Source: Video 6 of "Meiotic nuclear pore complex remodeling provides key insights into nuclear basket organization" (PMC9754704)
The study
The authors use live fluorescence microscopy of budding yeast (Saccharomyces cerevisiae, SK1 diploids) going through meiosis to ask how nuclear pore complex proteins, especially those of the nuclear basket, behave during the divisions and how this is controlled.

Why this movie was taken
It tests the role of phosphorylation of the basket protein Nup60. The cell carries Nup60-9A-GFP, in which nine candidate phosphorylation sites are changed to alanine, and Htb1-mCherry, a histone marking chromatin. Left panel: merge, apparently GFP in green and histone in magenta. Right panel: apparently the GFP signal alone in grey (the panels are not labelled). Cells were imaged in sporulation medium in a microfluidic plate at 30 °C. Maximum intensity projections over 8 µm, one image every 5 min, 46 frames (about 225 min in total), played at 4 frames per second. No clock is printed. Scale bar 2 µm. Parts of neighbouring cells may enter the field.

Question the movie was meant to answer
Where is the mutant Nup60 relative to the chromatin as the cell goes through meiosis, and does its distribution change at any stage?

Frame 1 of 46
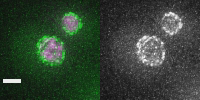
Budding yeast keeps its nuclear envelope closed through both meiotic divisions, so the spindle works inside the nucleus and the nuclear pore complexes stay in a membrane that must stretch and split. Nup60 belongs to the basket on the nucleoplasmic face of the pore; it binds the inner membrane and helps anchor other basket proteins such as Nup2 and Mlp1. Its attachment could be loosened by phosphorylation as division kinases become active. The 9A mutant removes nine candidate phosphorylation sites, so the test is whether Nup60 now stays at the envelope when the chromatin divides, and at which division.

At the start, Nup60-9A is at the nuclear periphery, forming a beaded rim around the Htb1-marked chromatin, as expected for protein docked at pores; spots over the chromatin are probably pores on the upper and lower surfaces, flattened by projection. The mutations therefore do not block recruitment. The larger nucleus, about 3 µm across, holds one undivided, patchy chromatin mass, most consistent with prophase I. Chromatin is sparse on one side, probably at the nucleolus, where a curved line of Nup60 runs inside the rim, perhaps an envelope fold. The smaller round nucleus probably belongs to a neighbouring cell, though cell outlines are not visible.

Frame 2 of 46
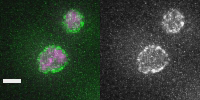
The nucleus is being moved and reshaped while its envelope stays intact, which fits prophase I. In five minutes the larger nucleus shifts by nearly 1 µm, widens, and gains a small notch on the side away from the neighbour. Inside, Htb1-marked chromatin is redistributed into thick, uneven patches but stays in one undivided mass. In yeast prophase, cytoplasmic actin cables pull on telomeres through envelope-spanning proteins (Mps3, Ndj1, Csm4), dragging chromosomes and distorting the nucleus; that probably drives this change, although drift or rotation of the whole cell could account for some of the displacement.

Nup60-9A travels with the envelope and still forms a beaded rim, now with a stronger arc beside the notch, perhaps where pores are clustered or the membrane is seen edge-on. The curved inner line is no longer evident, so if it was a fold, it was short-lived or has rotated out of view. Nup60-9A shows no sign of detachment.

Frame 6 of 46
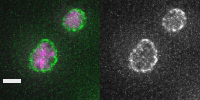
The nucleus keeps being pulled out of shape without dividing, so this is late prophase I or already metaphase I; no spindle marker separates them. Over these 20 minutes it loses the notch, rounds up, then within the last five minutes becomes pear-shaped, with a blunt lobe pointing roughly toward the neighbour. Its centre shifts about 1 µm while the neighbouring nucleus barely moves and stays round, so drift of the whole field is unlikely, although rotation of this one cell remains possible. Such reversible distortion fits intermittent pulling on the envelope, in prophase through actin-drawn telomeres, better than an elongating spindle, which should lengthen the nucleus steadily and separate the chromatin.

Htb1-marked chromatin passes from patches around gaps to a more even mass, and now forms thick, brighter clumps, still in one connected body. This may be the start of tighter compaction, but its patchiness has fluctuated throughout.

Nup60-9A follows every contour of the envelope, including the new lobe, so its attachment tolerates this deformation. A faint Nup60 tuft lay about 1.6 µm outside the rim at 15 min and was gone five minutes later, perhaps the tip of a thin envelope protrusion. The real test, release during division, has not yet come.

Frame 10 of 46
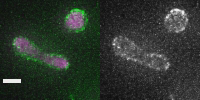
The nucleus has entered anaphase I: within one 5-minute step it stretches from a rounded body into a dumbbell about 7 µm long, with Htb1-marked chromatin massed at both ends and a faint strand between them. The elongating spindle, unlabelled here, is probably pushing the poles apart inside the closed envelope.

Before this, the nucleus turned angular, with shifting spikes and small Nup60 foci up to about 1 µm beyond the rim, probably pore-bearing tips of envelope protrusions. These fall in the last 15 minutes before anaphase, when a normal cell is usually in metaphase I (about 26 min long, PMC10577557), so prophase telomere pulling is a weaker explanation for them than for the earlier distortions. The chromatin evened out just before the split, so the clumps seen earlier were not steady compaction.

Nup60-9A still outlines both lobes and the neck. The rim is dimmer than before, but total Nup60 in the nucleus has not fallen; the same protein is spread over a longer envelope, and it stays punctate. In the study's companion cell with normal Nup60, the anaphase I dumbbell has almost no rim, only a haze filling the nucleus. The mutant therefore appears to resist a release that normal Nup60 undergoes, although a partial release is not excluded.

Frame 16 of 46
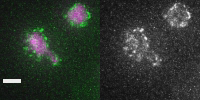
The nucleus completes chromosome segregation at anaphase I, then relaxes. Within five minutes the chromatin is in two masses with only a Nup60-lined tether between them. They then draw closer, from about 4.3 to 3 µm apart, as expected once the spindle disassembles and stops pushing. The tether suggests one continuous envelope; in other yeast meioses it stays continuous until the gamete nuclei form after meiosis II (PMC6711709).

Nup60-9A clearly rims both lobes after the split and its total amount is unchanged, so large-scale release at meiosis I looks unlikely.

The lobes then become angular, with Nup60 patches on chromatin-poor extensions. By the current frame most chromatin lies or overlaps in one large mass, and a narrow arm ends in a small bright clump with Nup60 at its tip. With the anaphase I spindle gone and the two lobes joined by envelope, the nucleus has probably folded together, the arm being the last part of one lobe not yet drawn in. Early anaphase II is possible, but two meiosis II spindles should push out more than one pole. The study's normal Nup60 and Pom34 cells gather their chromatin in the same way between divisions, so the mutation is not needed for it. Nup60 foci stand a little off the main mass, still outlining a larger envelope around it. The neighbour remains undivided.

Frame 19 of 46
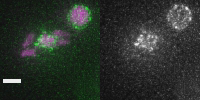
The nucleus is in anaphase II, and Nup60-9A is parting from most of the chromatin. The narrow arm is drawn back into the main mass, then Htb1-marked lobes push out in different directions, and five minutes later four bundles stand in two pairs. Two meiosis II spindles, unlabelled here, are probably driving them into the forming gamete nuclei.

Most Nup60-9A stays between the pairs in a beaded cluster about 2.5 µm across, while the four lobes have almost none. One lobe briefly carried bright foci, now gone from it. In other yeast meioses, core pore proteins move to a central envelope compartment excluded from the gametes, and basket proteins are found there with them for a short time (PMC6711709); at this moment Nup60-9A probably still sits on those pores. A faint haze around the cluster could mean that some has begun to detach. Htb1 also persists in the centre, most simply chromatin that has not yet been pulled out. The neighbour keeps its round Nup60 rim, which argues against general signal loss.

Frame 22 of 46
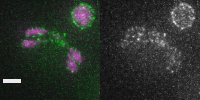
Anaphase II finishes emptying the centre of the nucleus, and Nup60-9A begins to appear with the forming gamete nuclei. Much Htb1 stays in the central compartment for ten minutes, first compact, then stretched along the axis; by the current frame it is nearly gone, while the two chromatin pairs are brighter and now about 5 µm apart. Most of that central Htb1 was therefore probably late-segregating chromatin: in other young yeast cells the gamete nuclei keep all the histone-bound chromatin after anaphase II (PMC6711709). Central Htb1 also lingers in the study's cells with normal Nup60 and with Pom34, so the mutation need not be its cause.

Nup60-9A rims this compartment while chromatin remains inside, then the rim breaks into a dimmer cluster. Meanwhile, weak signal along the lobes resolves into puncta beside and over both pairs. Part of the protein has probably left the central pores and is binding gamete envelopes. Normal Nup60 likewise returns to the dividing nuclei during and after anaphase II, while most core pore protein stays outside (PMC6711709). Without a core marker, delivery of whole pores cannot be excluded. The neighbour's rim dims too little to explain the loss from the centre by bleaching.

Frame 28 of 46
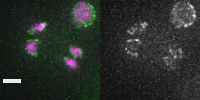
The cell completes exit from meiosis II, and Nup60-9A moves from the central compartment to the gamete nuclei. The Nup60 cluster between the pairs thins to a string, then within one 5-minute step loses its foci, leaving only faint haze. Beaded signal meanwhile sharpens around the chromatin, mostly in the first ten minutes, earlier and brighter on one pair, until all four nuclei carry Nup60. The haze may be detached protein awaiting import and rebinding to new pores. In other yeast meioses, core pore proteins largely stay outside the gametes for hours, although some reappear around them, while basket proteins mostly return within 30 minutes (PMC6711709). In the study's Pom34 cell the central cluster likewise persists after the gamete nuclei form. Release and return is therefore more likely here than movement of whole pores. Because normal Nup60 makes the same transfer, the nine sites appear dispensable for this second redistribution. The neighbour's rim stays strong.

Htb1 has rounded into four compact masses, consistent with spindle disassembly and envelope closure. In the last five minutes, two nuclei deform: one has bright chromatin at one end and a Nup60-lined, chromatin-poor extension, and its sister has a Nup60 arc standing off the chromatin. The gamete envelopes are probably expanding unevenly or being pulled.

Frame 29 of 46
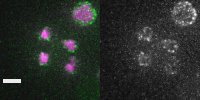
The four gamete nuclei separate from their pairing, and each keeps its own Nup60-9A. In five minutes the two pairs draw together, from about 5 to 3 µm apart, while the closely spaced sisters spread from roughly 1.4 to 2.3 µm, leaving four nuclei near the corners of a square. This fits loss of the meiosis II spindles, with nuclei repositioning as prospore membranes close and young spores pack together. Neither membranes nor spindles are labelled, and rotation of the cell could contribute.

Nup60 puncta form small rings around the nuclei, in places standing off the Htb1 mass, perhaps over nucleolus or other chromatin-poor nucleoplasm; one nucleus remains dimmer. No central cluster returns, so the transfer holds. The previously elongated nucleus is compact again, while a nucleus in the other pair now has a weak chromatin extension. Such brief distortions suggest pulling or crowding more than the uneven envelope growth I proposed.

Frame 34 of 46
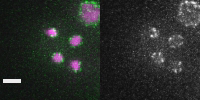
The four gamete nuclei are settling into a stable post-meiotic state, each keeping its Nup60-9A. Over 25 minutes the Htb1 masses remain separate and compact, and Nup60 puncta surround them at every step, so the protein's return is sustained. The dimmest nucleus shows distinct foci in this frame, but its signal has only flickered over the interval without a steady rise, so continued docking cannot be inferred. No Nup60 cluster re-forms between the nuclei. Any core pores left there would be invisible; in other yeast meioses they are destroyed when the vacuole lyses (PMC6711709), which this movie cannot show.

The nuclei still turn and deform. The stretched nucleus rounds up within ten minutes, while another briefly gathers a bright Nup60 patch at one end and later extends chromatin where Nup60 is sparse. Such reversals suggest residual pulling or crowding rather than division. Most displacement is shared with the undivided neighbour and is therefore drift, but one gamete nucleus moves about 0.8 µm further, consistent with packing of young spores.

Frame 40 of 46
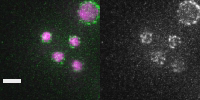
The four gamete nuclei keep their Nup60-9A through another 30 minutes. Beaded rims around compact Htb1 masses persist at every step in three of them, and no central cluster returns, so the post-meiotic distribution looks stable. The fourth nucleus alternates between a few foci and haze and is hazy again now. It carries about a quarter less Nup60 than its siblings, while its Htb1 is nearly as bright, so it probably holds less of the protein; lying near the edge of the imaged depth would explain only part of the difference.

The nucleus with the chromatin extension keeps it for about ten minutes, and a small Nup60 spot appears just beyond the tip, perhaps pore-bearing envelope being drawn out. The extension then retracts, and Nup60 encircles the rounded chromatin more evenly. In the last ten minutes this nucleus moves about 0.8 µm, circling around its siblings rather than away from them, while they move much less, so something acts on it alone, probably crowding or residual cytoskeletal pulling within its young spore. The neighbour remains undivided with a strong rim.

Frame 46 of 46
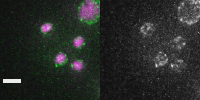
The four gamete nuclei hold their Nup60-9A to the end of the movie, so the post-meiotic state is stable. Nup60 puncta keep surrounding compact, separate Htb1 masses, and no central cluster returns. The dimmest nucleus again shows foci after flickering between foci and haze, so it does keep Nup60 at its periphery, though less of it. Chromatin shapes still change reversibly. The nucleus farthest from the centre of the group ends about 0.9 µm farther from its siblings, mostly gained in the last 20 minutes with small reversals; its spore is probably still repositioning.

Overall, Nup60-9A showed no clear release at meiosis I, then left the central envelope for the gamete nuclei during meiosis II. In the study's normal Nup60 cell, the rim gives way to nuclear haze for one or two frames at anaphase I and then returns, so phosphorylation at some of these nine sites is probably needed for that first release. The second redistribution occurs in both cells and does not require them. These are single cells sampled every 5 minutes, and this movie has no core pore marker, so a brief or partial release at meiosis I, or the fate of the old pores, cannot be settled here.

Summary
Budding yeast divides its chromatin inside a nuclear envelope that stays closed, so the pores and their basket must be sorted along with the membrane. At 0 min, Nup60-9A lines the envelope of an undivided nucleus, probably in prophase I, and follows its distortions over the next 40 min. The early ones are probably cytoskeletal pulling on telomeres; the last ones probably fall in metaphase I. At 45 min the nucleus elongates in anaphase I with Nup60-9A still around both lobes and its total amount unchanged. The lobes then draw together, probably as the spindle disassembles, and by 75 to 80 min most chromatin is gathered in one mass.

By 90 min, anaphase II has made four chromatin bundles in two pairs, with most Nup60-9A left between them. By 105 min the central compartment has almost emptied of Htb1 and Nup60 puncta appear at the pairs. By 115 min the central cluster has lost its foci, and by 135 min all four gamete nuclei carry beaded Nup60. They keep it to 225 min while moving apart and changing shape. The undivided neighbour dims only slowly, which argues against simple bleaching.

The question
Largely answered for this cell. Nup60-9A surrounds the chromatin at the nuclear periphery before and during meiosis I (frames 1 to 16). It is dimmer at anaphase I (frame 10) because the same protein is spread over a longer envelope. The study's normal Nup60 cell instead loses its rim to a nuclear haze at anaphase I for one or two frames, so the mutation probably blocks or strongly reduces that release; a brief or partial loss between frames cannot be excluded. The distribution changes clearly at meiosis II: Nup60-9A is mostly left between the bundles (frame 19), then lost from the centre while appearing around the gamete nuclei (frames 22 to 28), where it stays (frames 29 to 46). Normal Nup60 does the same, while core pore proteins mostly stay outside (PMC6711709), so this second step does not need the nine sites. More cells, finer time steps and a core pore marker in the mutant would make this firm.

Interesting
1. Htb1 stays in the central compartment for about ten minutes after four bundles form. The study's normal Nup60 and Pom34 cells show it too, so it is probably ordinary late-segregating chromatin, perhaps rDNA, rather than a mutant defect. Tagged rDNA and a spindle marker would test this.

2. Nup60-9A returns earlier and more brightly to one pair, and one gamete nucleus keeps about a quarter less Nup60 than its siblings although its Htb1 is only about 8% lower. Depth therefore explains only part of it. The normal Nup60 cell has a similar spread among its four nuclei, so unequal shares may be usual. Counting Nup60 and a core nucleoporin per nucleus in unprojected stacks across many tetrads would test it.

3. The neighbour's nucleus widens from roughly 2.6 µm to 2.9 µm without dividing, while its total Nup60 does not rise. This could be nuclear growth during a delayed entry into meiosis, with existing pores spread over more envelope; bleaching could hide added protein, and flattening is possible. I am moderately sure of the widening but not its cause. Volume measurements with a prophase marker such as Zip1 would help.

